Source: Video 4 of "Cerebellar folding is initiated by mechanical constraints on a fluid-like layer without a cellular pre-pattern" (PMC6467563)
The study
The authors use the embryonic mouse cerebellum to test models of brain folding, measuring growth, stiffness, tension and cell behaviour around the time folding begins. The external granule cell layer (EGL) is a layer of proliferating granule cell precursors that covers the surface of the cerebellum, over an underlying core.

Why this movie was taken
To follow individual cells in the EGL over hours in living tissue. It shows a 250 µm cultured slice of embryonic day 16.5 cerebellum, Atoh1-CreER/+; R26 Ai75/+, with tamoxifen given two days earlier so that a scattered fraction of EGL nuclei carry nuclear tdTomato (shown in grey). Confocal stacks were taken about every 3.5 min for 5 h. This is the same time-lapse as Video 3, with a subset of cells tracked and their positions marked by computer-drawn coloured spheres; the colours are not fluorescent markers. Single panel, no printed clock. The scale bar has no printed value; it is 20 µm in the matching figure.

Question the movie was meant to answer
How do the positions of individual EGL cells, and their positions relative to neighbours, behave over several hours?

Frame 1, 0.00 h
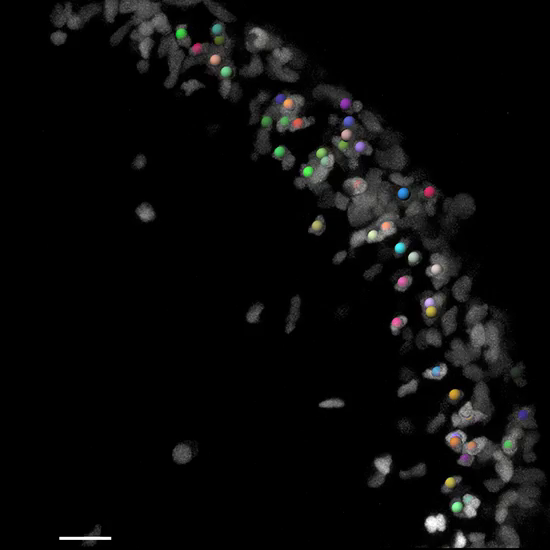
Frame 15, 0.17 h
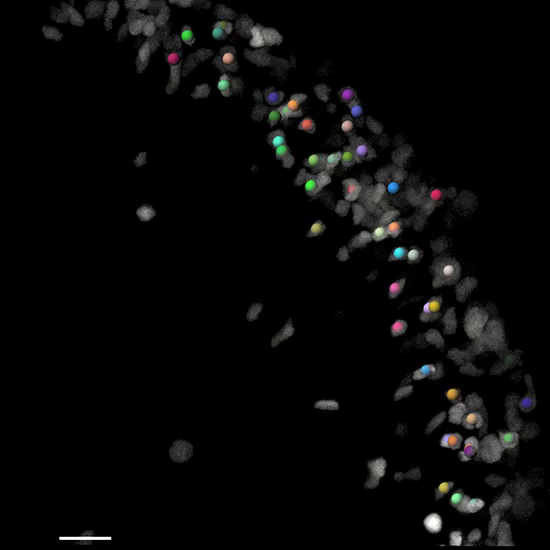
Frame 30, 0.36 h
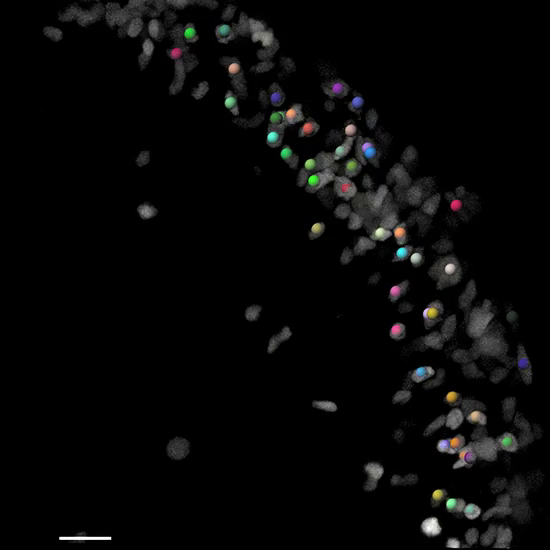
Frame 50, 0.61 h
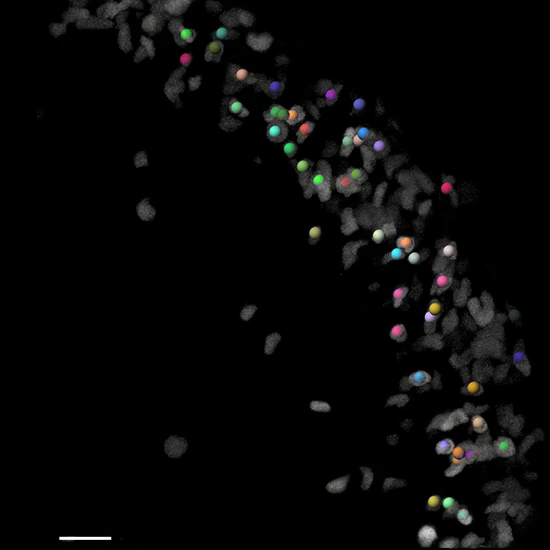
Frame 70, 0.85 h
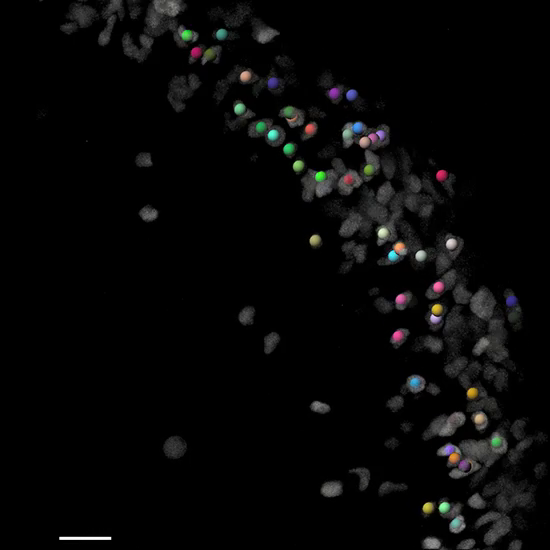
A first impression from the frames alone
Outer precursors may have a net drift along the layer opposite to the inner edge and core. Seen, from approximate start and end positions: core nuclei and several core-facing precursors shift about 8-16 µm toward the lower end, whereas several outer mid- and lower-band cells end about 13-65 µm farther toward the upper end. There are exceptions: an outer spindle cell and a few others go the other way. Inference: beneath the individual wandering there could be a weak mean tangential bias by depth, that is, slow shear between the EGL and its core. This matters because sliding of the layer over the core changes how differential growth is converted into stress. The notes reject collective flow from opposed short-term paths, which does not exclude a small mean drift.

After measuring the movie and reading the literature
Outer granule precursors lag behind drifting deeper tissue
In the lower half of one cultured slice of embryonic mouse cerebellum, the inner cells of the surface layer drift with the core while the outermost cells on average stay put, a slip of roughly 2 micrometres per hour that may only reflect the slice settling in culture.

Two tests that the idea needs cannot be run: only one slice is public, and the movie is a projection with no depth or fixed landmark. Two that were run weaken it: the upper half of the arc shows no directional bias, and significance is marginal without the authors' own marked cells.

The reader suspected that outer granule precursors drift along the layer against the inner cells and core. In the lower half of the arc something of this kind is seen, in a different form. Among marked cells, 6 of 7 outer ones went toward the upper end and 13 of 14 inner ones toward the lower end. That outer group is tiny, partly hand-read and selected by the authors; before stitching the trend was not significant. I therefore followed every labelled nucleus in the unmarked copy. Outer tracklets are evenly split, 59 of 111 upward, mean +0.13 µm/h; inner ones mostly go down, 23 of 110 upward, mean -1.86; core-side ones likewise, 4 of 31 upward, mean -2.27. The outer-inner difference is 2.0 µm/h [1.2, 2.8], about 10 µm in 5 h. Tracklets share cells; time-block tests give p from 0.003 to 0.058 by grouping, and excluding marked cells leaves 1.65 µm/h, p=0.0495. Image cross-correlation agrees in sign at lower amplitude. An imposed shear was mostly recovered, so linking errors do not create the stillness of the outer cells.

So the outermost precursors are not streaming; deeper tissue is moving beneath them. The step lies about 15 µm down, inside the EGL. Inner precursors ride with the core, so 'the layer slides over the core' is not what the pixels show.

The cause is untested. The slice is deforming: core nuclei shift about 10 µm, turn a few degrees and spread, and outer nuclei move outward. Subtracting a rigid or uniformly stretching motion fitted to the core leaves 2.0-2.4 µm/h in the lower band, so simple drift is not enough. But the difference is largest in the first third (3.2, then 1.0 and 1.6), as settling of a mounted slice would give. I favour slice deformation that the loosely coupled outer cells do not follow, and put real shear in the embryo at 15%.

The paper reports no obvious directionality. Its Figure 5B shows an outer cell going up and core-facing cells going down, without core motion. The earlier folding model neglects the subcortex's shear energy. Of six papers opened, none reports this shear in the passages read.

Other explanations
(a) Real slow shear inside a fluid-like EGL in the embryo (about 15%). For: depth step in all nuclei, survives affine correction. Against: one half of one slice, nothing clear in the upper band (44/89 against 51/101 up), p=0.0495 without the authors' cells, varies in time.
(b) Directed migration of outer cells toward the upper end as a population (about 5%). For: 6 of 7 tracked lower outer cells. Against: 59 of 111 outer tracklets up, mean +0.13 [-0.52, 0.73].
(c) Projection or z-tilt (about 10%). For: no z data; outer nuclei are dimmer. Against: bright and dim nuclei at the same depth differ little (+0.35/-0.11 outer; about -2.2/-1.3 to -1.7 deeper); brightness is a poor z proxy.
(d) Chance from a few wandering cells (about 5%). Against: tracklet intervals do not overlap. For: blocks and tracklets share cells, and coarse blocks give p=0.04-0.06.
(e) Rigid motion or mislinking alone: excluded.

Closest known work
Nearest: PMC6467563 (the source; read in parts) - same recording, motile cells exchanging neighbours, states no directionality; what is left is the depth-dependent difference in mean tangential motion against a drifting core. PMC6706858 (opened, keyword passages): model with radial glia tethering surface to subcortex; neglects shear energy of the subcortex; no measurement of sliding. PMC10370211 (opened, keyword passages): motile EGL directing growth mainly anterior-posterior; no sliding in those passages. PMC6811643 (opened, keyword passages): chick EGL time-lapse, motile precursors; no population drift in those passages. PMC8211449 (opened, keyword passages): postnatal explants, multipolar precursors about 25 µm/h, single-cell motility. PMC2246128 (opened, keyword passages): precursors spread from the rhombic lip over the surface at E12.5-E15.5; earlier, not against the core. Eight searches found no report of such shear; the search covers titles and abstracts of open papers only.

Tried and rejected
As descriptions: 'outer cells as a population drift up' (59 of 111 tracklets) and 'EGL slides over its core' (inner EGL moves with core). As sole cause: repeated frames, mislinking, arc centre (lower band 1.9-2.1 with three circles, upper +0.99 to -0.53), rigid or affine motion. Unresolved: z-tilt, uneven settling, replication.

